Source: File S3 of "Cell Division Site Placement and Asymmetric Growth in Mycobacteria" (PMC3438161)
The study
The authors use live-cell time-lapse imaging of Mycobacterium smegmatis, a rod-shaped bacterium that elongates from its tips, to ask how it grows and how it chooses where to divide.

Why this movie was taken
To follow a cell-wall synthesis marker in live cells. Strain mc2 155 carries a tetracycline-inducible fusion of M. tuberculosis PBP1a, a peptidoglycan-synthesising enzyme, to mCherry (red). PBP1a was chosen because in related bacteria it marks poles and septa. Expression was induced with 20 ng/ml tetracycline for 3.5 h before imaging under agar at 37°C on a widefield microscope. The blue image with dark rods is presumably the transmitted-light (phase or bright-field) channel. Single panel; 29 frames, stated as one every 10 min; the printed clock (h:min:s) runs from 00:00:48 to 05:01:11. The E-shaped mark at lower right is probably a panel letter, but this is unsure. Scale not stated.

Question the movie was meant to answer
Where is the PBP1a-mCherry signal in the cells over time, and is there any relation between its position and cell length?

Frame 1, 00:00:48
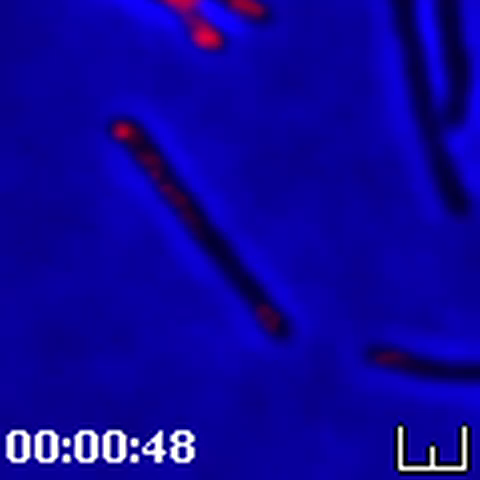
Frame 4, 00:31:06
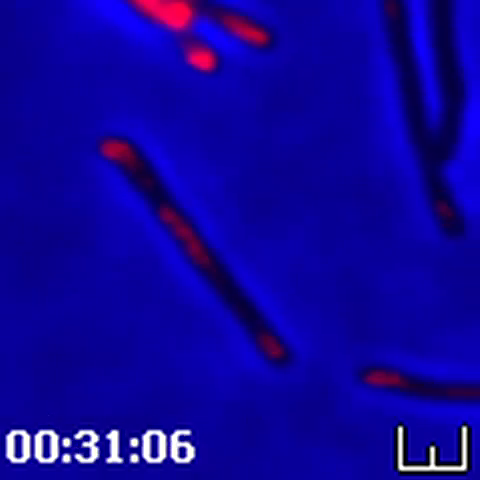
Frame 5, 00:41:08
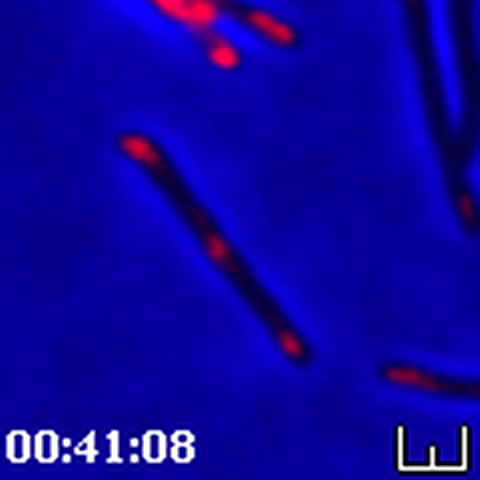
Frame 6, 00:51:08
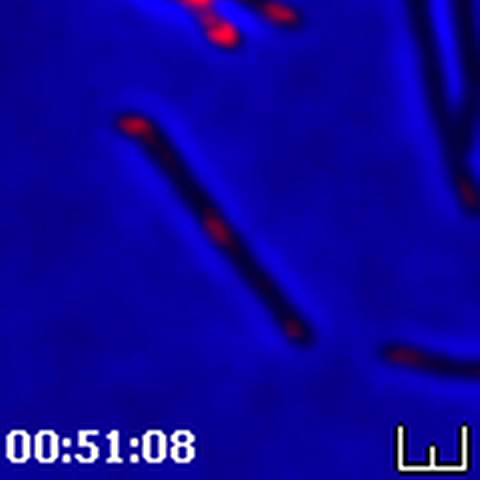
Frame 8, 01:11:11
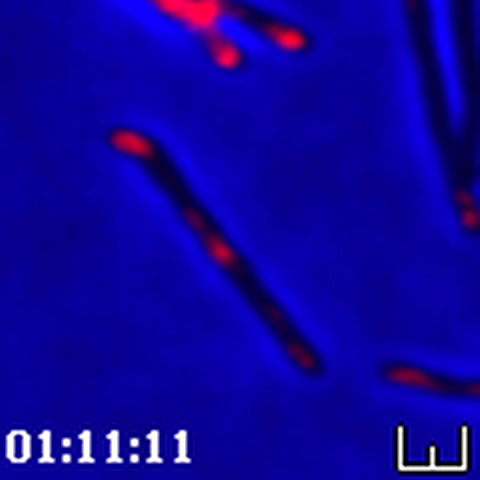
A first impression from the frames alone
The PBP1a-rich half exists from the first frame, and the mid-cell focus forms near its edge. In the first frame, side-wall PBP1a already occupies mainly the half next to the brighter pole and fades out near the middle. The compact focus appears near that edge by 00:41. Satellites, tails and the second site then lie mostly on the same side, while the wall just beyond the focus stays nearly clear. The notes considered a forming septum as the barrier behind the late contrast, but the asymmetry predates the focus and any septum visible here. An inherited polarity of the membrane or wall could set it, for example through pole age or the last division site, with the future site forming at the territory's boundary. Weak patches in the far half around 02:01-02:21 and after 03:51 show the exclusion is not complete.

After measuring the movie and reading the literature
Wall enzyme starts one-sided, then gathers mid-cell
In one growing bacterium, a wall-building enzyme lies mostly in one half at first and within 40 minutes is gathered at mid-cell, where the authors place the future division site; the change is better read as a shifting patch than as a fixed territory whose edge picks the site, though one cell cannot settle it.

The tests that would settle this are missing: no photobleaching, no pole age, no frames closer than 10 minutes, and one cell per movie. What follows is one cell, compared with three others.

The starting asymmetry is real. In 4 of 4 opening frames the bend half has far more side-wall PBP1a-mCherry (31-54 v 2-9), while the far pole is bright and both halves are equally dark in phase. The focus appears in frame 5 near the place where the patch faded out.

The reading of a fixed territory with a boundary is not supported. The patch limits shift, its centroid moves from 0.33 to 0.50 of cell length in 50 minutes, and from frame 3 to 4 the bend half loses about what the centre gains. The bias then drops to 0.17-0.35 for about two hours and returns strongly in 13 of 13 late frames. Two things count against simple sliding: the total falls about 30% in frame 5 although the poles brighten, and the brightest point steps back in frame 3. Loss from the wall with fresh assembly at mid-cell is therefore open.

The authors already describe patches that shift before settling at mid-cell, and Figure 3E shows this cell at 11, 31 and 41 minutes. S1 and S2 fit a patch stage before the spot.

The late bias comes with a second focus in the faster-growing bend half. I infer, weakly, an early next division site. It lies at 0.60-0.63 of that half rather than its middle, and in S1 the slower half is richer in 8 of 8 frames from frame 29. A septal barrier is equally untested.

Other evidence favours some lasting polarity. In S4 the same half is richer in 35 of 35 frames. In S1 the signal about the focus lies on the brighter-pole side in 24 of 32 frames by one measure, but 18 of 28 after the focus by another. S2 is weak. Strong early one-sidedness repeats in 0 of 3 movies. In S4 the richer half is the slower-growing one, so growth does not predict the side.

Side-wall PonA1 and asymmetric side-wall labelling are published (PMC6191288). What is left as new is the half-by-half record of one cell: seen, unexplained, and of modest interest.

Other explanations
1. Inherited half-cell territory whose edge sets the site. For: the edge does lie near the site in S3; mild bias mostly stays on that side in frames 5-16; S4 keeps its richer half in 35 of 35 frames (means 0.37 and 0.36); in S1 the early patch lies toward the brighter pole, the focus at 0.44 lies toward the other end of that patch, and side-wall signal about the focus is on the brighter-pole side in 24 of 32 frames. Against: patch limits shift; bias drops by more than half after frame 4; S1's sign about the final site changes before the focus; S2 is weak. In S4 the richer half is the slower-growing one (1.70 v 3.57 px/frame), unlike S3, and bright-pole glow in a short cell may inflate it. No movie shows birth. Probability about 0.12.
2. Pole-derived supply. For: bend pole brighter in frames 1-4 (91 v 56); S1 and S4 also lean to the brighter pole; in frames 1-2 signal reaches the pole-exclusion edge. Against: in frames 3-5 the patch is separated from the pole by a dimmer stretch; in frames 19-25 the far pole is the brighter one yet the bend half is richer. Contributor about 0.35; sole cause about 0.1.
3. Septum as diffusion barrier. Could sharpen the late contrast; cannot explain frames 1-4. The paper puts invagination about 160 min after condensation, about frame 19 here, so timing is compatible with the late phase. Untested; about 0.35 for the late phase.
4. Tilt or defocus. Against: phase darkness and far-pole brightness. Below 0.03.
5. Over-expression or mCherry clustering. PMC6191288 raises both concerns. May exaggerate patchiness; does not choose a side. The mCherry-alone control is diffuse (Figure 3D), which argues against simple tag clustering. Contributor about 0.3.

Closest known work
PMC3438161 (source, opened): nearest. Same cell and the same kind of patch settling at mid-cell. Left as new: the half-by-half measurement in this cell, the weakening and return of the bias, and the late second focus; all n = 1.
PMC6191288 (opened, passages): asymmetric labelling gradients from the poles along the sidewall, and PonA1-mRFP partly on the sidewall. Differs: labelling snapshots and population profiles, no link to a later site in the passages read.
PMC7864634 (opened, passages): PonA1-mRFP along the sidewall. Differs: no half bias or time course in the passages read.
PMC4483258 (opened, passages): PonA1-RFP at poles and mid-cell; overproduction gives ectopic poles mostly at one end. Differs: no interior patch in the passages read.
PMC4016276 (opened, passages): FAS-II enzymes and MmpL3 at old poles and at the septum before division. Differs: other proteins, foci rather than a side-wall patch.
PMC9678360 (opened, passages): LamA co-precipitates with PonA1; PgfA localises asymmetrically. Differs: polar asymmetry.
PMC11898655 (not opened, search opening only): FhaA and asymmetric growth.

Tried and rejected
- Fixed territory edge: disfavoured in S3 because both patch limits shift; not excluded.
- Tilt or defocus: rejected.
- Richer half = faster pole: S3 yes; S4 opposite; S1 mixed; S2 weak.
- Faster half starts the second site first: S3 yes; S1 frames 29-36 opposite.
- Strict conservation of signal: holds frames 3-4, fails at frame 5.
- Kink as wall landmark: kink-to-focus distance drifts noisily, 124 to 150 px; not used.
- Signal 12-30 px beside the focus: contaminated by the focus; not used.
- S2 frames from about 28 are mis-segmented at neighbours; frames 1-27 used. S4 early focus calls at 0.25-0.30 caught a patch near the pole, so its post-focus set starts at frame 19.
- Not run: centroid track in S1, S2, S4; neighbours are cropped. Not possible here: photobleaching, pole age, finer time steps.

